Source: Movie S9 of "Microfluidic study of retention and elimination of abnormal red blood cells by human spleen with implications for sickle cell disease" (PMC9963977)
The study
The authors build an oxygen-controlled spleen-on-a-chip. One module has narrow slits; the other (M-Chip) has macrophages cultured in a channel beneath a gas channel. They use it to test how healthy and sickle cell disease red blood cells are held back and removed at different oxygen levels.

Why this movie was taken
It is one of several M-Chip recordings following individual red cells and macrophages, to compare red cell types and oxygen conditions. Here a red blood cell from a patient with homozygous sickle cell disease (SS) is filmed with a human THP-1 macrophage under normoxia (oxygenated). It is a single greyscale view with no fluorescent colours; the imaging mode is not stated for this movie. Playback is sped up 64 times; no clock or scale bar is visible in the frames supplied, and many file frames are repeats.

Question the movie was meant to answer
How does a macrophage interact with an SS red cell under normoxia, what happens to each cell, and over what time?

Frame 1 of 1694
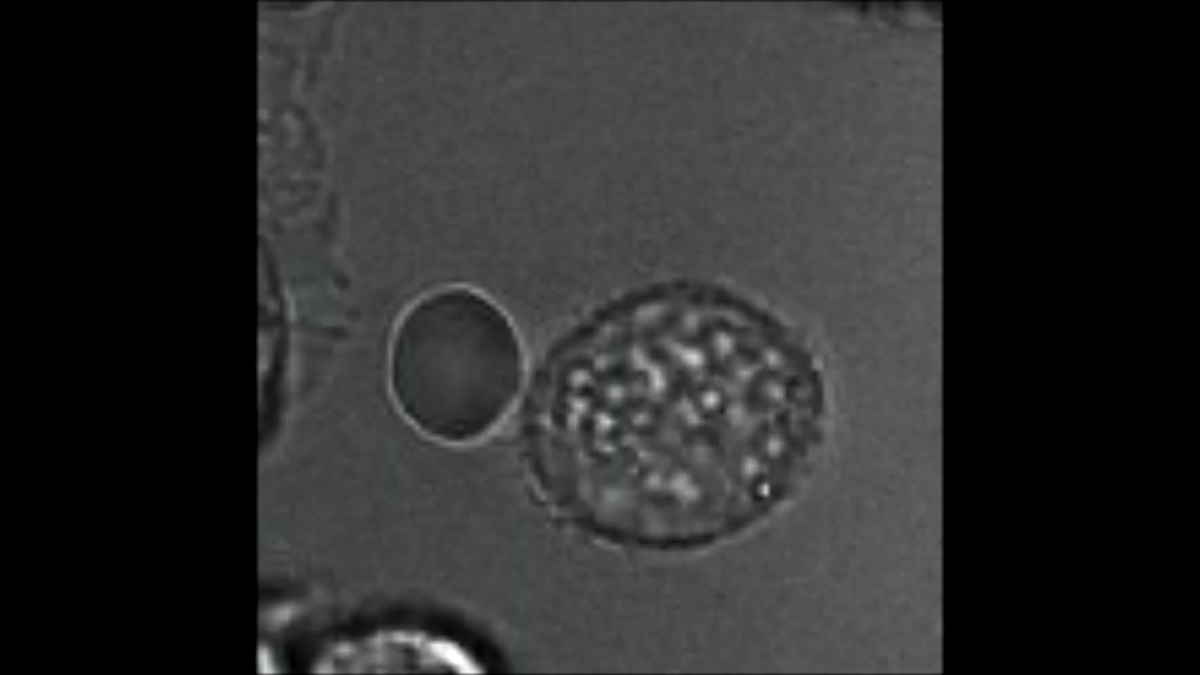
A human THP-1 macrophage sits beside a single SS red cell, a pairing that models how red-pulp macrophages in the spleen inspect and remove damaged red cells. In other work, macrophages recognise bound antibody, complement or exposed phosphatidylserine, while CD47 on the red cell signals through SIRPα to restrain engulfment. If "eat me" signals win, actin pushes a membrane cup around the target, and the sealed phagosome fuses with lysosomes that digest it. SS red cells often carry more of these signals because repeated sickling and oxidative stress damage their membranes. Under normoxia, haemoglobin S should be largely unpolymerised, so the test is whether that lasting damage is enough to provoke uptake, and how fast.

The red cell is still outside and intact: its smooth, slightly oval outline and evenly dark interior fit a haemoglobin-filled cell without sickle-like projections. It shows no clear central pallor, so it may be dense or partly spherical, though focus could hide a dimple. The macrophage, about twice as wide, is packed with granules and vesicles and has a finely ruffled edge. The two cells are touching or nearly so, and a faint strand at the lower part of their interface is probably an early membrane tether. No phagocytic cup is evident.

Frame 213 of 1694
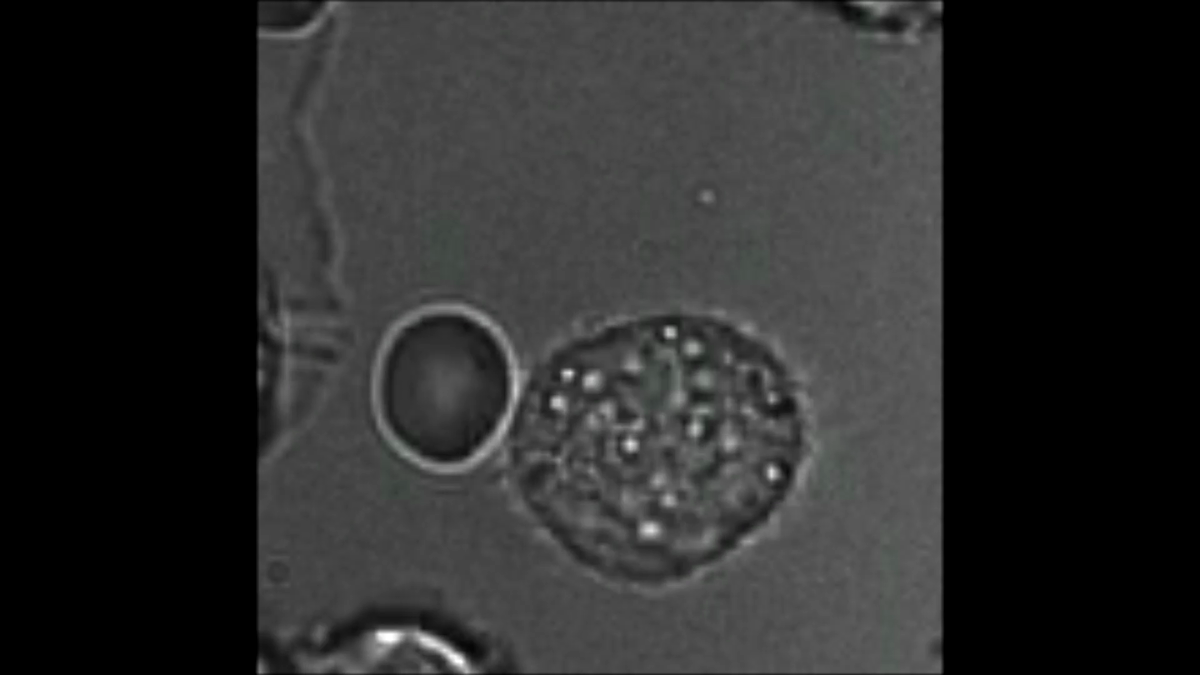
The macrophage is still holding the SS red cell at its surface without beginning to engulf it. The two membranes stay in contact throughout, but the contact remains narrow: no arms of macrophage membrane climb around the red cell, which keeps its smooth oval outline and dark, haemoglobin-filled interior. Binding and internalisation are separate steps, so receptor signalling may still be below the threshold for building an actin cup, or CD47–SIRPα may be restraining it. This view cannot tell these apart, or confirm firm adhesion, because much of the pair's shared movement is field drift.

The macrophage is otherwise active. Its vesicles rearrange repeatedly, consistent with motor-driven transport and cytoplasmic flow, though refocusing contributes. Its outline becomes slightly more angular, with small ruffles on either side of the contact by the end, probably from cortical actin remodelling.

The strand I called a probable tether does not persist distinctly, so that reading is weaker. A faintly lighter red cell centre leaves a shallow dimple possible.

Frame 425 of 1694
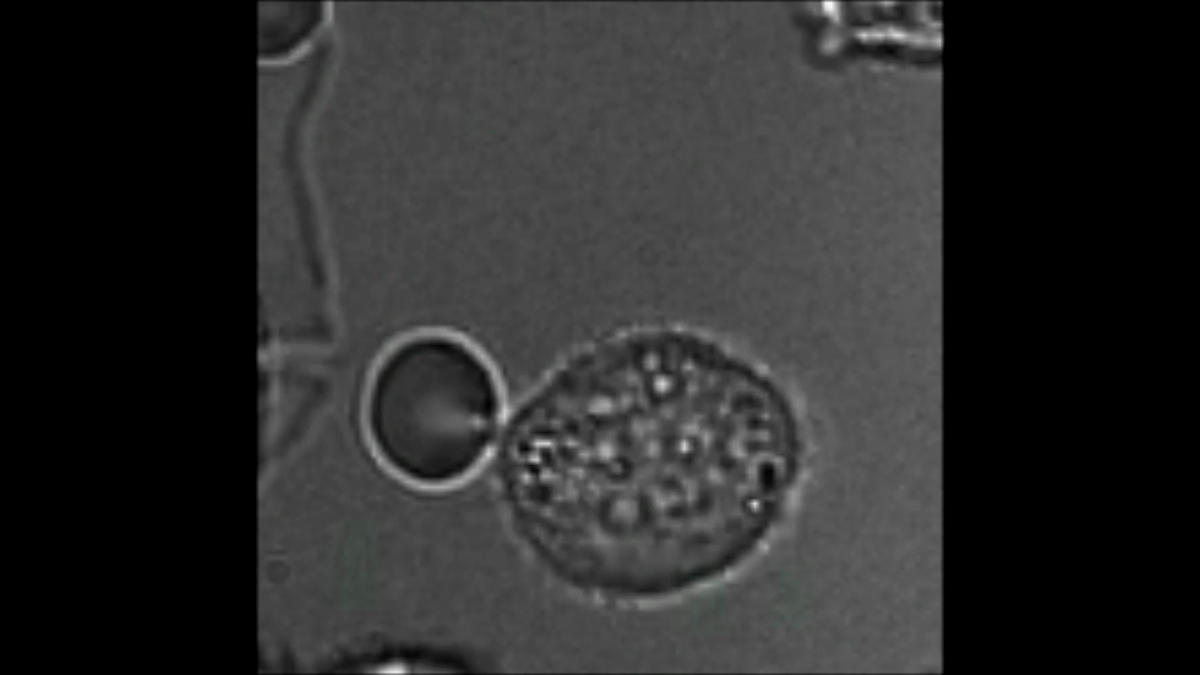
The macrophage now appears to be acting mechanically on the SS red cell at their contact. Late in the interval, quite abruptly, the red cell develops a pale, cone-shaped streak running inward from the touching point, and its outline becomes rounder. The streak probably marks a local membrane fold or indentation that thins the haemoglobin path, made by an actin-driven protrusion pushing in or by adhesion pulling on the membrane. A tilting dimple could look similar, but the cone's point meets the contact, which favours a local force.

The macrophage prepares more gradually. It tapers toward the red cell, while granules gather and stay in the cytoplasm just behind the contact, consistent with polarisation toward the target. In other phagocytes, such polarisation can deliver membrane to a forming cup; whether it does so here is a guess.

The red cell remains outside, dark and without visible haemoglobin loss, and no membrane arms surround it, so engulfment has not visibly begun.

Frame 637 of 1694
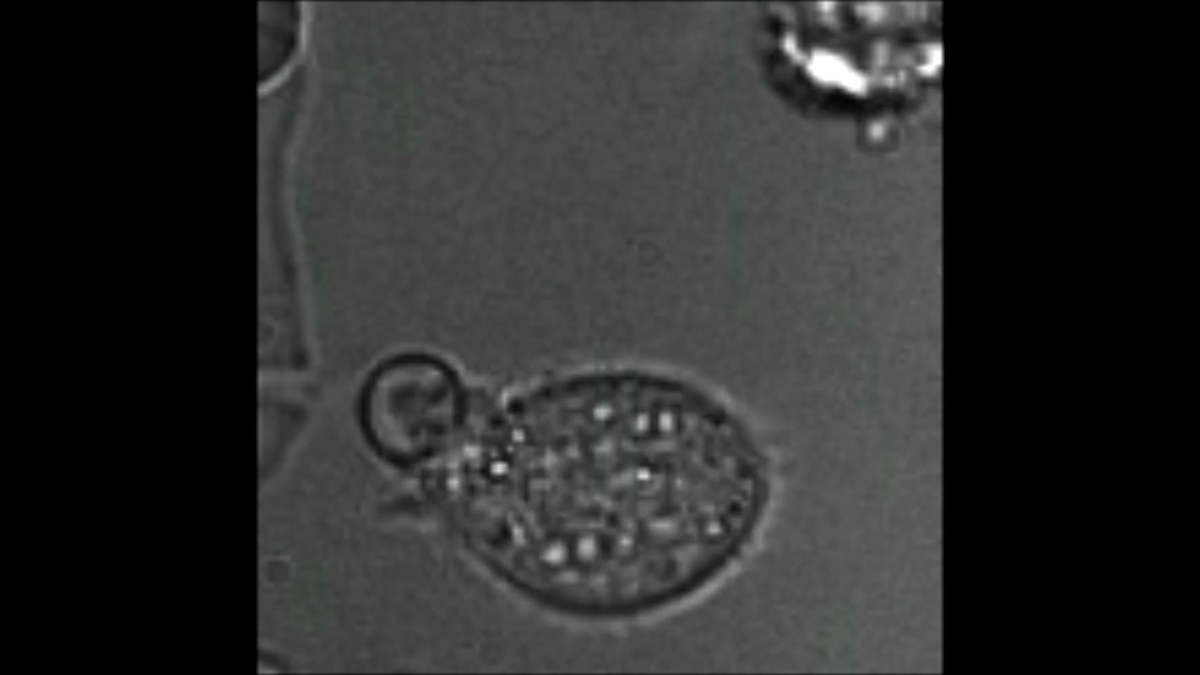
The macrophage has moved from contact to attack, and it reshapes the SS red cell from a broad oval into a small, nearly round body without fully engulfing it. The earlier cone now looks like the start of this: the contact edge becomes scalloped, then granular, probably macrophage-derived material presses a bite-like gap into the red cell. Between about frames 450 and 505 the red cell's mean diameter falls by roughly a fifth while its interior darkens under the same bright rim. A flattened cell pulling into a sphere would do both, because light then crosses a thicker layer of haemoglobin, so the cell can narrow this much without losing its contents. In other macrophages, actin-driven "teeth" indent soft targets, and contraction can squeeze or nibble them (PMC8585483). Nibbling off of membrane (trogocytosis) is possible here, but no detached fragment is clear.

Only after this shrinkage does the red cell pale, as its rim switches from bright to dark; it is briefly drawn out toward the macrophage, then rounds again with patchy contents. It becomes no paler than it was before the attack, and the rim switch marks a new focal plane, so lysis is not shown.

After the paling, the macrophage extends ruffled membrane around the contact and past one side of the red cell, a plausible partial cup. Most of the red cell's outline remains outside.

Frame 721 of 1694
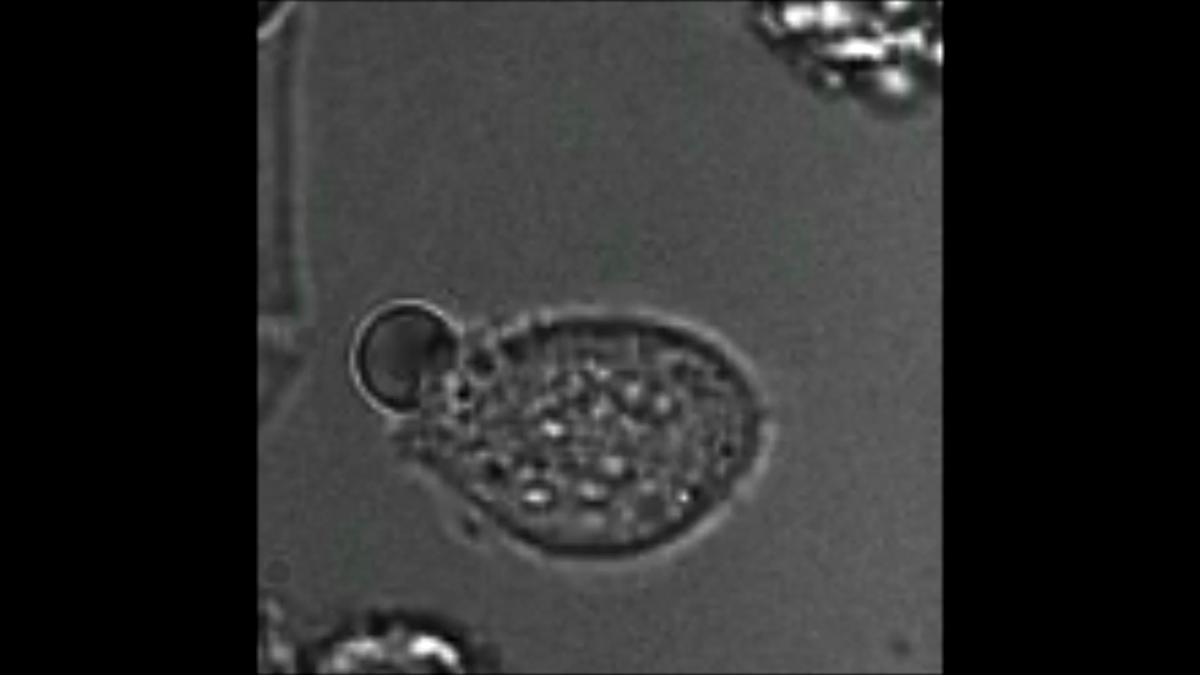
The macrophage keeps its grip on the SS red cell and appears to be pressing its front around the near side, but it has not swallowed it. The red cell's patchy interior gradually evens out, and it ends as a smooth, uniformly dark disc, so it probably still holds much of its haemoglobin. A lysed ghost could not refill, so the earlier paling was more probably a change in focus or cell shape. The final darkening and bright rim coincide with refocusing, so a small haemoglobin loss cannot be excluded.

At the contact, granular macrophage material still overlaps the red cell's edge, while the loose flap beside it draws back into a broader, ruffled front. This fits actin-driven remodelling of a partial cup, perhaps stalled by restraining signals or by too few "eat me" ligands. The red cell shows no clear further shrinkage, and most of its outline remains free.

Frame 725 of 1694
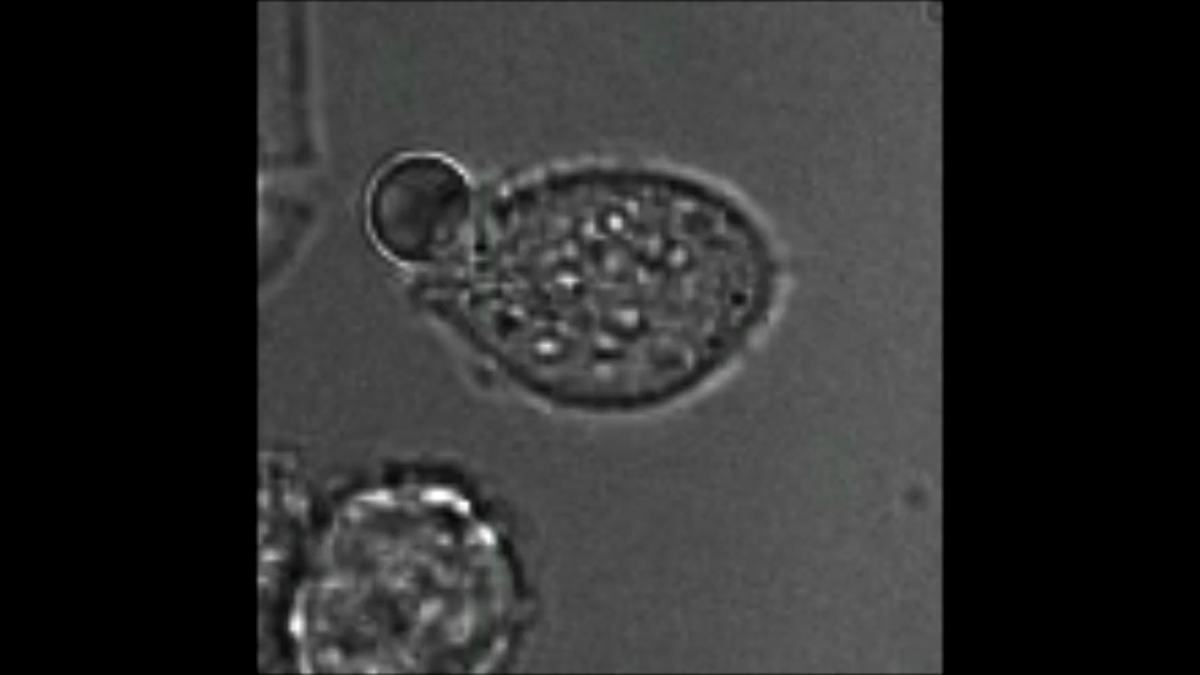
The macrophage and the SS red cell have not visibly changed their relationship. The channel wall, neighbouring cells and this pair all shift together, so the field was repositioned and neither cell migrated. The red cell keeps the same position against the macrophage's front, which fits continued attachment, but a shift of the view puts no known load on the bond and does not test its strength.

The red cell stays round, dark and about the same size, supporting the view that it retains much of its haemoglobin. Its interior looks slightly more uneven and the granular notch at its contact edge is clearer, but focus sharpened at the same time, so I would not call this new damage. The macrophage's larger vesicles keep roughly the same arrangement and its ruffled front does not advance around the target. This interval is too short to separate a stalled partial cup from a slowly advancing one.

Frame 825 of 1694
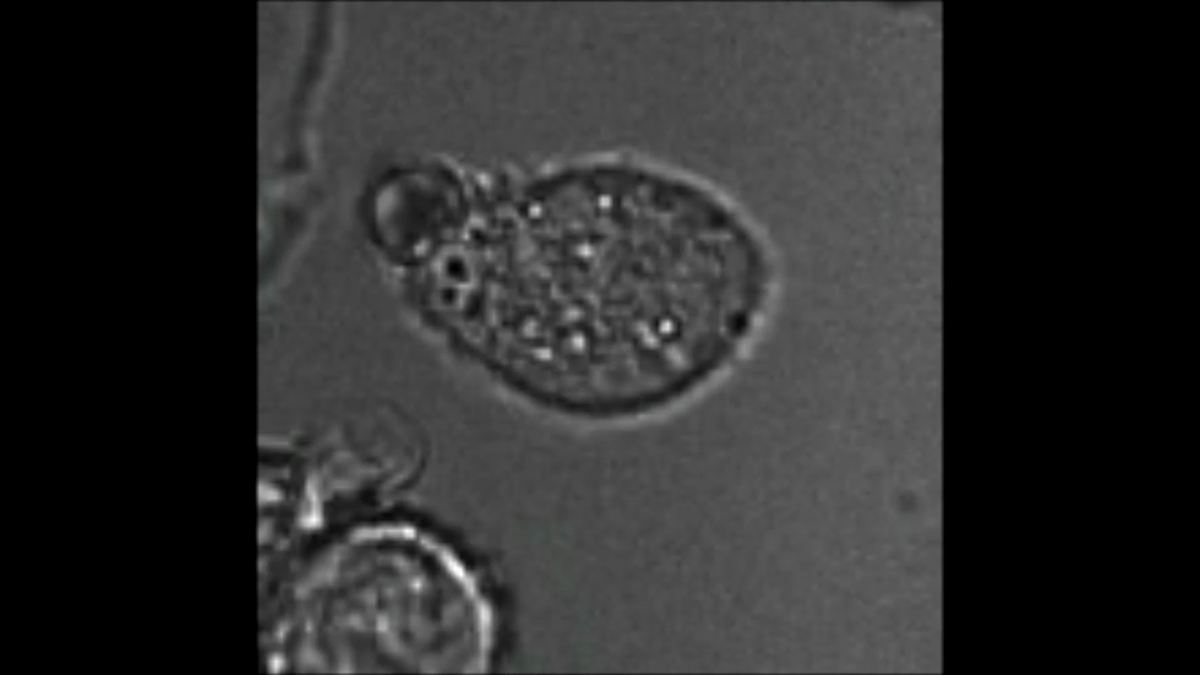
The macrophage is strengthening its hold on the SS red cell. Its loose, ruffled front gradually fills with granular cytoplasm, and by the end this material lies against the red cell's near and lower sides, with a thin fold arching over its upper near edge. This favours a slowly advancing partial cup over a fully stalled one, probably driven by actin, though the outer side of the red cell remains free. Several dark, round bodies gather just behind the contact; they may be vesicles delivered to the cup or ingested red cell material, but no fragment is seen entering.

The red cell remains round and looks slightly smaller and more uneven inside. Its rim turns from bright to dark as focus shifts, so neither membrane loss nor haemoglobin loss can be inferred.

A neighbouring cell, probably another macrophage, rather abruptly extends a thin, rounded, granule-poor veil that changes shape without touching the pair. A lamellipodial ruffle is likely; a bleb is possible.

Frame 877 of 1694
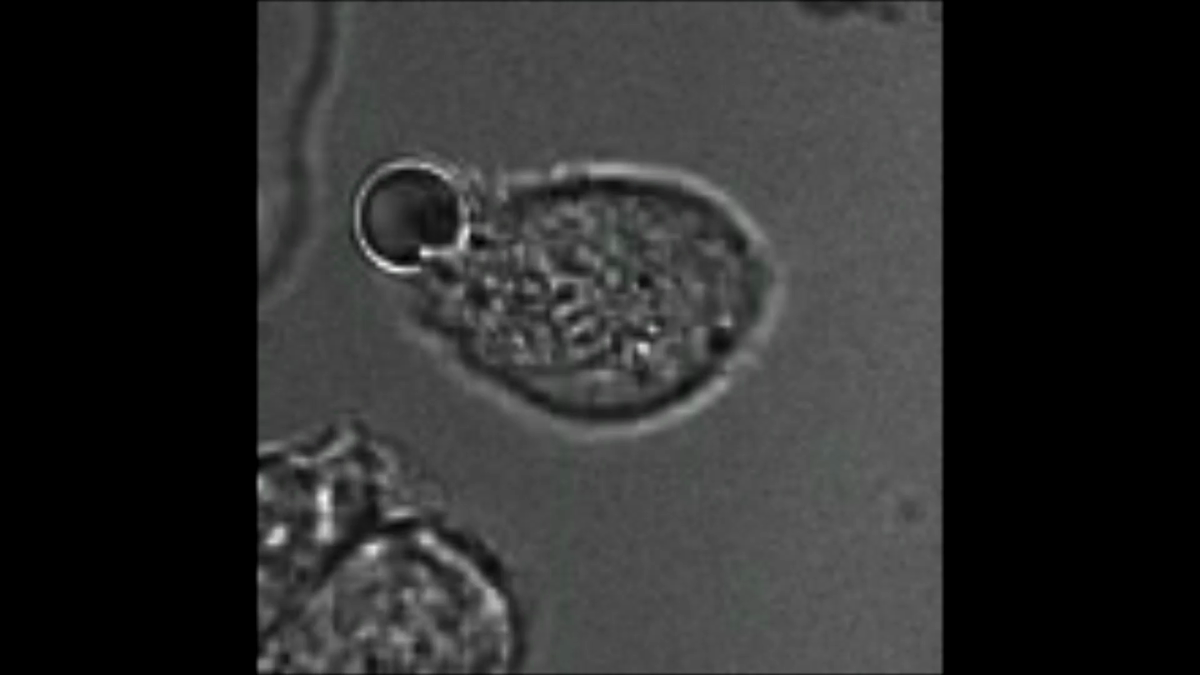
The macrophage keeps its grip on the SS red cell but makes no clear headway in swallowing it. The red cell stays round and dark with most of its outline free, so it still appears to hold much of its haemoglobin. Its lower near edge shows a stepped notch that becomes sharper late in the interval, consistent with macrophage membrane pressing in or overlapping it. Because the early switch to a bright rim is a focus change, I cannot call this a deeper bite. The fold over the upper near edge is no longer distinct, which weakens my reading of an advancing cup. The dark bodies behind the contact also become less distinct as granules rearrange, so lasting delivery to a cup is unsupported.

The neighbouring cell gradually loses its clear veil: the thin outer rim fades while a crumpled, granular edge forms inside it. This now favours a bleb, whose rebuilt actin–myosin cortex would probably pull the membrane back, though a folding ruffle remains possible.

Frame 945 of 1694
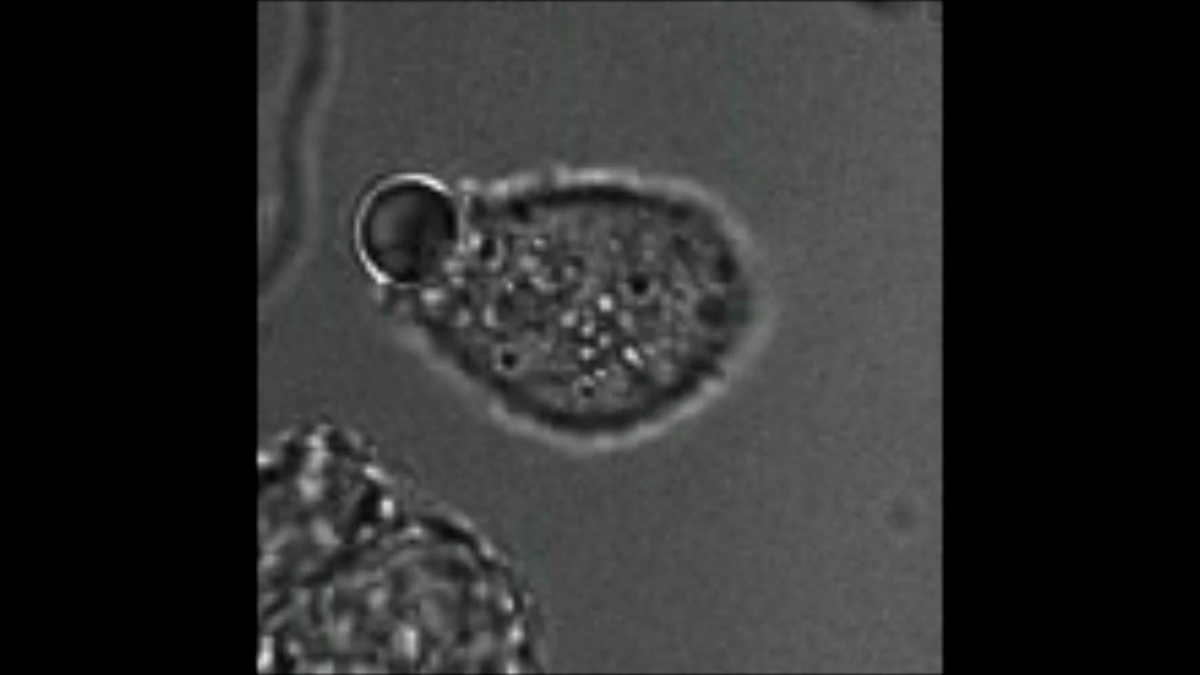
The macrophage holds the SS red cell in a shallow, partial grip, and the red cell still resists being taken in. The stepped notch at the red cell's lower near edge softens gradually. Late in the interval, granular macrophage material briefly obscures that side as the red cell looks paler, but the cell then reappears round, dark and about the same size. Lost membrane or haemoglobin would not return like this, so this notch was more likely macrophage membrane overlapping or denting the red cell, with focus adding to it.

By the end, macrophage granules border the near side and reach just beneath the red cell, consistent with ruffles probing the target, while its outer side stays free. Actin is probably still turning over without building a closing cup.

The neighbouring cell's remaining veil progressively shrinks into a compact, granular edge, which fits bleb retraction by cortical actomyosin, though a collapsing ruffle remains possible.

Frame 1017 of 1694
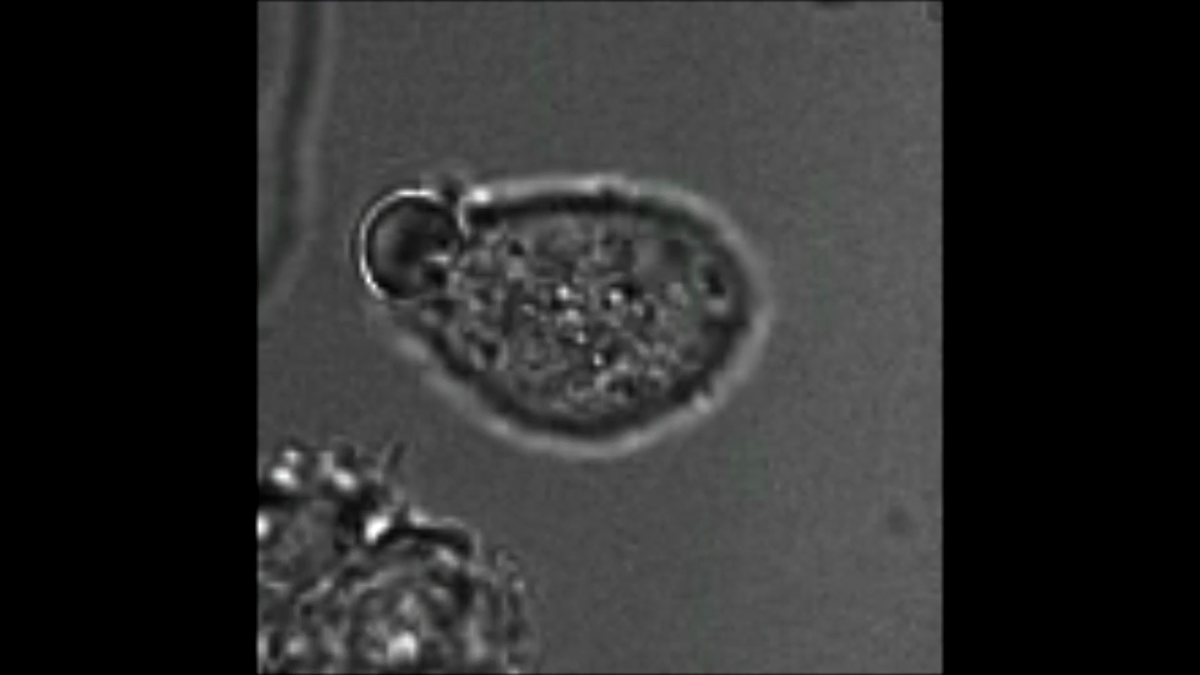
The macrophage renews its push on the SS red cell after a quiet spell. For most of the interval the red cell keeps a nearly complete, smooth near edge. Then, late on, pale granular material spreads into or over its lower near side, while a small fold of macrophage membrane builds up at the upper near edge. Flanking the target on both sides fits actin rebuilding a partial cup, and the earlier softening of the notch now looks like one retreat in a repeated probing cycle. The red cell's free outer rim stays bright throughout, so focus alone is a weaker explanation, but overlap and true indentation still look alike. The rest of the red cell stays dark, so there is no clear haemoglobin loss.

The neighbouring cell abruptly pushes out a second smooth, rounded bulge that shrinks more slowly, which strengthens the bleb reading. A thin spike then stands at the site and persists, probably a filopodium or a ruffle seen edge-on.

